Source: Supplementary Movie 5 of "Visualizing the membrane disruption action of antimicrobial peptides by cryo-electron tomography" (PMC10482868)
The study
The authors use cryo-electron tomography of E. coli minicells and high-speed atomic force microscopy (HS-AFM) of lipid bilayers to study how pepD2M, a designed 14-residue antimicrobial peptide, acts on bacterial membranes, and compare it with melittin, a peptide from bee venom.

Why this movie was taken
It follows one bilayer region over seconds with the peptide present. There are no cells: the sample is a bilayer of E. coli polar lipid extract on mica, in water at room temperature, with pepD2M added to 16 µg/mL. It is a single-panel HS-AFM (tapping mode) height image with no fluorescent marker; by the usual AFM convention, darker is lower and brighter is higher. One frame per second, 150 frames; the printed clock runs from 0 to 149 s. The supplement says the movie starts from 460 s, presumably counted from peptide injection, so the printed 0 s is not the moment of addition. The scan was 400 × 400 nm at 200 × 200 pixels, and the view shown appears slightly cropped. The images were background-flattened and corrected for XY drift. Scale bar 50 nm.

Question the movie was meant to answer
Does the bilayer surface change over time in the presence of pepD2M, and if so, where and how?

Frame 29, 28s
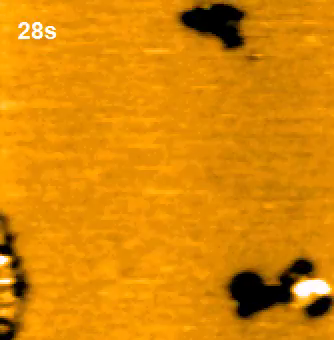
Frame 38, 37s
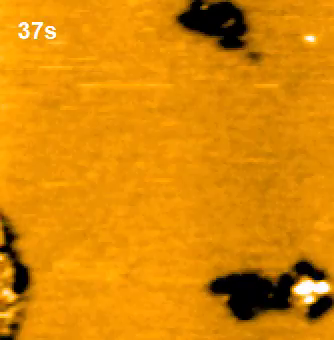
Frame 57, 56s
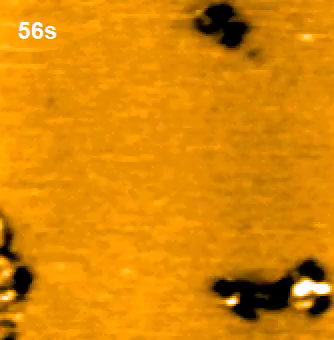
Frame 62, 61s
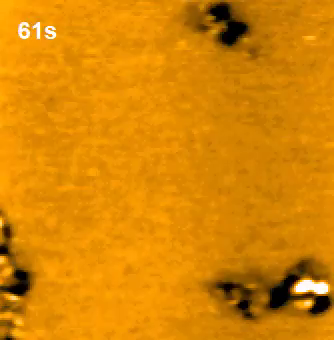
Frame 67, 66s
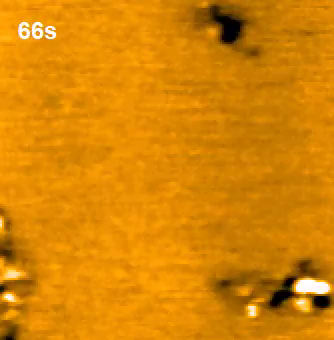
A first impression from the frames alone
Separate defects switch from growth to resealing almost together. Seen: the upper and merged defects stop expanding at about 40 s and the left-margin defect at about 45 s. Refilling is clear from 51-55 s, and all three pass half-filled at about 58-62 s, although up to roughly 300 nm of intact sheet separates them. Established: line tension closes bare holes and edge-active molecules can oppose this, but neither predicts a shared reversal time at independent edges. Inference: a variable common to the whole sheet changed, such as lateral tension, lipid supply from outside the view, or free or bound peptide. A drift in tapping force is a serious rival, because a relaxing force could also let every hole close at once.

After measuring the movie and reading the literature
Distant membrane holes refill within seconds
In one movie of a peptide-treated lipid film, 3 of 3 large holes, 175-265 nm apart, began to refill within about 5 seconds of one another, but whether the film, the peptide or the scanning probe set that time has not been tested.

What cannot be tested comes first. No force log, peptide-free bilayer, washout or larger field is available, so the cause of this event is open. It is one movie with three defects.

What is seen: on a lipid bilayer several minutes after pepD2M, an upper hole, a lower hole merging with a ring round a bright particle, and a ragged left-margin defect enlarge, pause and refill. Refilling starts at 49.5, 52.5 and 54.5 s and is half done at 60-62 s, across 175-264 nm of sheet. The timing survives a correction for baseline brightness. The match is not exact: the upper and lower intervals do not overlap, the ring lags, and a core of the upper hole never refills for good. Growth is in step for the upper and lower holes (r 0.91) but not for the left defect (0.22, 0.19), and nothing is shared by all three after 75 s. Under independence, onsets this close have p 0.005 to 0.04, depending on the window assumed.

What might cause it: the new surface starts lower than the old sheet and islands form inside holes, which suggests material landing on exposed mica as well as edges spreading, although refilling is mainly edge first. Movie 6, also with pepD2M, offers a partial likeness: isolated islands appear along a bare strip from about 63 s, 23 of them by 71 s, with half-transition at 70-74 s in all eight bands. But image noise in the intact sheet steps down at 70-71 s, so a probe change may have helped there. In Movie 5 the same noise test would miss a modest change. I therefore favour a surface-wide supply of material at only about 45%, with a force or tip change at 28%.

Movie 4's dimples show no shared reversal, and the melittin network in Movie 9 shrinks slowly. Melittin also gives islands on bare mica in Fig. 6c, so deposition itself is ordinary.

The paper plots two of the three curves in Fig. 4c, while its text calls pore formation and disappearance random and reports refilling and deposition separately. The nearest paper I opened reports CM15 defects closing over 38-46 minutes in the same lipid. What remains new is small: a near-shared start of refilling in 3 of 3 defects of one field. It is real in the pixels, and its meaning is unproven.

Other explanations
1. Change in tapping force or tip (about 28%). For: would act on all holes together; no setpoint or amplitude is given in the text I read; the Movie 6 noise step above; in Movie 5 a fine-noise rise at index 46 (z 3.5, fourth largest cluster, larger one at 88). Against: no clear step at 49-55 s; upper core stays open; lower-right ring lags 6-9 s. My noise test is too weak to exclude it: an injected 15% row-noise drop at 52 s gave only z -1.3 (fine noise -3.6).
2. Sheet tension or lipid influx from outside the view without deposition (about 15%). For: mainly edge-first refilling. Against: lower new surface and interior islands.
3. Coincidence of independent holes (about 10%). For: 3 defects, 1 field; p up to 0.04 under a narrow null; left defect's growth is not in step; no correlation after 75 s; paper calls events random. Against: 45-75 s correlations 0.58-0.91.
4. Display or flattening artefact (about 2%). Sheet level tracks hole area (r 0.94), but a relative threshold keeps half times at 61-65 s; shapes change and no frames repeat.

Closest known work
Nearest opened, by keyword passages: PMC10672887 (CM15 on E. coli polar lipid bilayer, AFM): separate defects close over 38-46 min, one incompletely; cites melittin pores resealing. Same: peptide-made defects close in the same lipid. Differs: minutes, and no shared reversal time in the passages read. PMC10482868 (source; opened): same data, two of three curves plotted, called random. PMC8465339 (alamethicin, indolicidin; passages opened): some defects widen while others fill, over hours. PMC7725780 (daptomycin HS-AFM; passages opened): material accumulates in pores and vanishes within about a second, stochastically; resembles the flickering spots. PMC12735085 (Pep-1; abstract opening only): edge erosion and aggregates. Left as new: only the shared start of refilling at 3 separate defects, in seconds, in 1 movie.

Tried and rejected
Thresholds fixed against relative: timings keep. Baseline shift as cause: follows hole area. Noise test for force change: insensitive in Movie 5 by injected control, and positive in Movie 6 at 70-71 s; my first report wrongly leaned on the Movie 5 noise averages. Scan-line alignment of Movie 6 islands: none beyond chance (p 0.59 or more). First small-dimple coordinates were wrong (those values in checks discarded; redone). Shared growth of all three: rejected. Pure edge closure: not the whole story. Movie 4: central and left dimples persist while others come and go. Movie 9: decline overall in all three parts of the network.

